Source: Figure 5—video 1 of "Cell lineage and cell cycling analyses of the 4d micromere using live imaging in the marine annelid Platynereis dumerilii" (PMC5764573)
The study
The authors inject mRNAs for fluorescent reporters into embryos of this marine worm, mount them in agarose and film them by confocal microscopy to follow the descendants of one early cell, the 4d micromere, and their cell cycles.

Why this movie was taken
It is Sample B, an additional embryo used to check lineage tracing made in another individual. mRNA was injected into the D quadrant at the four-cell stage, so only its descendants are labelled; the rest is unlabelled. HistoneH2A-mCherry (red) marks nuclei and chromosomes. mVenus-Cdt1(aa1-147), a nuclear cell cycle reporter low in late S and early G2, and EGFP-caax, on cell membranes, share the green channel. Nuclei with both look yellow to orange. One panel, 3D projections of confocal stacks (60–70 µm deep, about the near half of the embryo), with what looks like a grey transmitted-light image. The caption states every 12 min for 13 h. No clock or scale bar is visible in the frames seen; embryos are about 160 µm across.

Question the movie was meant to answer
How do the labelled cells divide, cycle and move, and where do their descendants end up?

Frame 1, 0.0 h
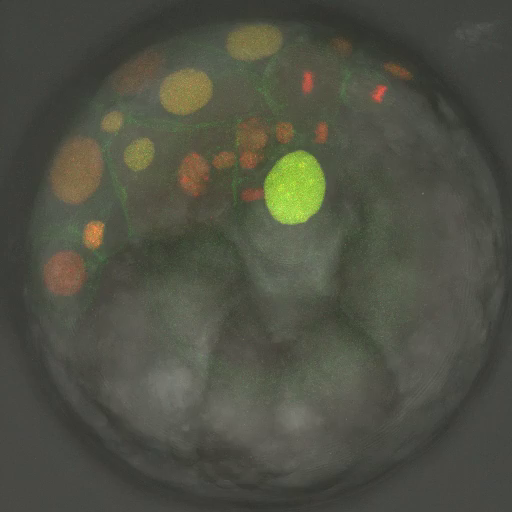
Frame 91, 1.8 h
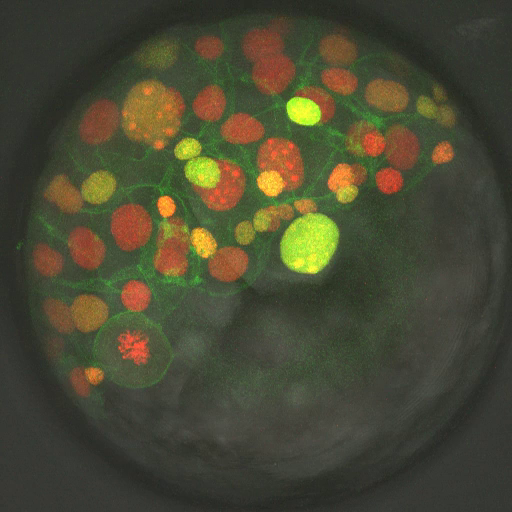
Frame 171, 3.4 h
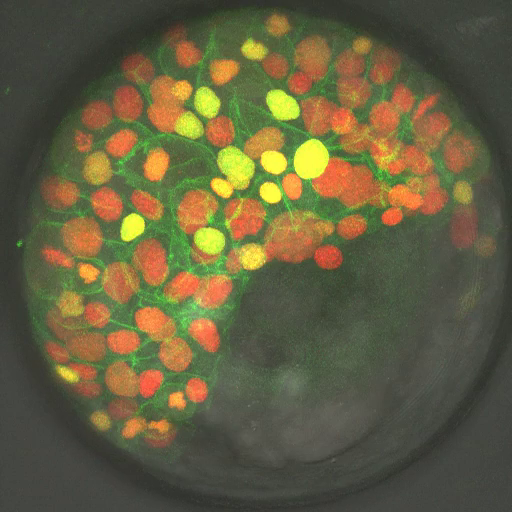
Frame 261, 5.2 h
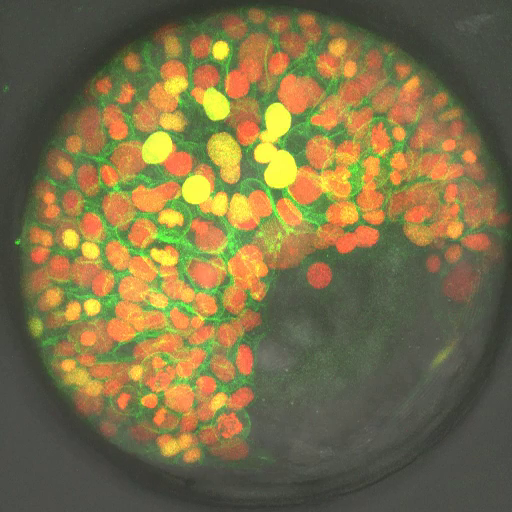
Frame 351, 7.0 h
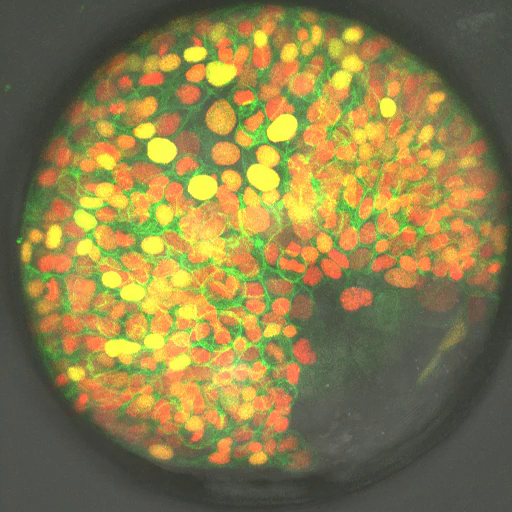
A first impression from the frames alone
Presumed 4D daughters stay Cdt1-poor for about three hours without dividing. By 2.4–2.6 h both nuclei have little Cdt1, and they remain so until about 5.4 h while the neighbours go through several cycles. 4D was loaded with Cdt1, so the daughters should have inherited reporter protein and mRNA. The reporter is low in late S and early G2, so low Cdt1 for this long fits a very slow S phase or an endocycle better than ordinary G1. The large nucleus also swells to about 20 µm. Inference: the yolk-rich endoderm line may switch to slow replication or polyploidy, and the unequal pair may split into two endodermal fates.

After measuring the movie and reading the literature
Small daughter of a yolk cell pauses undivided
In three of three worm embryos, the small-nucleus daughter of the yolky cell 4D soon lost a cell cycle reporter and stayed undivided for about three hours with constant size, which looks more like a long pause than DNA over-replication, although DNA copying was not tested.

The decisive tests, EdU, DNA content and a view of how the pause ends, cannot be run on these movies; the cell cycle phase is therefore inferred.

The yolk-rich macromere 4D, labelled by the authors in Sample A, has a bright green nucleus for nearly two hours and then divides, in 3 of 3 embryos. The products have very different nuclear sizes. In Sample B the large one re-imports mVenus at telophase, and by the next time point both nuclei are red. The compact nucleus then has green of 22-25 from 2.6 to 5.2 h, against 20-22 over bare yolk, where 4D had about 180 and neighbours reach 75-150. It shows no division before it is crowded. The same holds in Sample A (about 2:40 to 6:05) and Sample C (2.4 to 5.2 h): 3 of 3. For comparison, the paper gives 30-50 min between divisions of teloblasts 4ML to 7ML, detailed for Sample A.

The large daughter is less certain. Its reporter falls in both embryos where it can be measured, over about 20 min in A, but other nuclei then overlie it; sustained low reporter is shown only in B, 1 of 3.

Endocycling is not supported. Compact nuclear diameter and integrated histone signal are flat in 3 of 3, and the large nucleus in B, about 16-18 um, is no larger than 4D at 18.5-21.5 um. The paper's calibration favours early G2 for reporter-free nuclei, 23 against 7 in S, and its 8ML cell has a similar red interval annotated G2, repeated in Samples A to C. I put a G2-like pause at 0.5 and slow S at 0.25.

Evidence against: most 8ML/R traces climb gradually, while the compact nucleus in B stays flat; the 8ML label rests on the reporter itself; and A retains slight green above its surroundings. Green rises late in all three compact nuclei, which could be late-G2 re-accumulation or crowding.

The passages and figures opened, including those showing Samples B and C, do not describe this pair, although the compact nucleus is visible in Figure 3-figure supplement 1C. The nearest known result is 8ML in the same paper. New is only its counterpart in the compact 4D daughter. Fate and cause are untested.

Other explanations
(1) Slow S phase, the first reader's main idea: fits replication-coupled Cdt1 destruction and flat low reporter; against, 51 of 58 EdU-positive nuclei still had reporter. Untested by EdU here. About 0.25.
(2) Endocycle or polyploidy: against, no repeated Cdt1 cycle while isolated, flat size and H2A in 3 of 3 compact nuclei, large nucleus in B not larger than its mother. Not excluded for the large nucleus, whose integrated H2A cannot be measured. About 0.05.
(3) Reporter no longer made after 4D divides (mRNA or translation loss): loss within 12-30 min is faster than dilution, and reporter was re-imported at telophase, so the initial loss needs degradation; later failure to re-accumulate could still be this. About 0.15.
(4) Optical loss of green in yolk: 4D was bright green in the same place and red stays strong; it could hide a little green in the deep large nucleus. About 0.05.

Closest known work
Nearest: PMC5764573 (opened; source). Same embryos and reporter; 8ML/R show a Cdt1-poor red interval of hours called G2. What is left as new: the same kind of interval in the compact daughter of macromere 4D, 3 of 3 embryos, flatter than the 8ML traces, with its exit unseen.
PMC2676505 (opened, passages): in Ilyanassa many of the longest cell cycles occur in small daughters of very unequal divisions; a snail, and no phase reporter in the passages read.
PMC4008618 (opened, passages): Platynereis blastopore forms between 4D and 4B, with MAPK activity in macromeres at gastrulation; no cycle data in the passages read.
PMC6805352 (opened, passages): live Platynereis lineage of the episphere, not macromeres.
PMC3724503 (opened, passages): 4d of Crepidula; no 4D cycle found.
Searches 26-28, 31, 32, 35, 39 gave no match. Wilson 1892, Ackermann 2005, and Fischer and Arendt 2013 were not read here and may record the 4D division.

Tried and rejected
Duplicated frames as a cause of an apparent pause: rejected, each time point is held 10 frames but the movie advances. Automatic tracking through the whole movie: rejected, neighbour capture. Unusual swelling of the large nucleus: rejected in B. Treating the red nucleus on the yolk at 6.6-8.2 h as the same cell: unsafe. Sustained low reporter in the large daughter of Sample A: not shown, overlap. Large daughter in C: hidden. My first draft said both daughters cleared the reporter within 12 minutes and that teloblasts cycled at 30-50 min in the same embryos; both were too wide and are corrected.

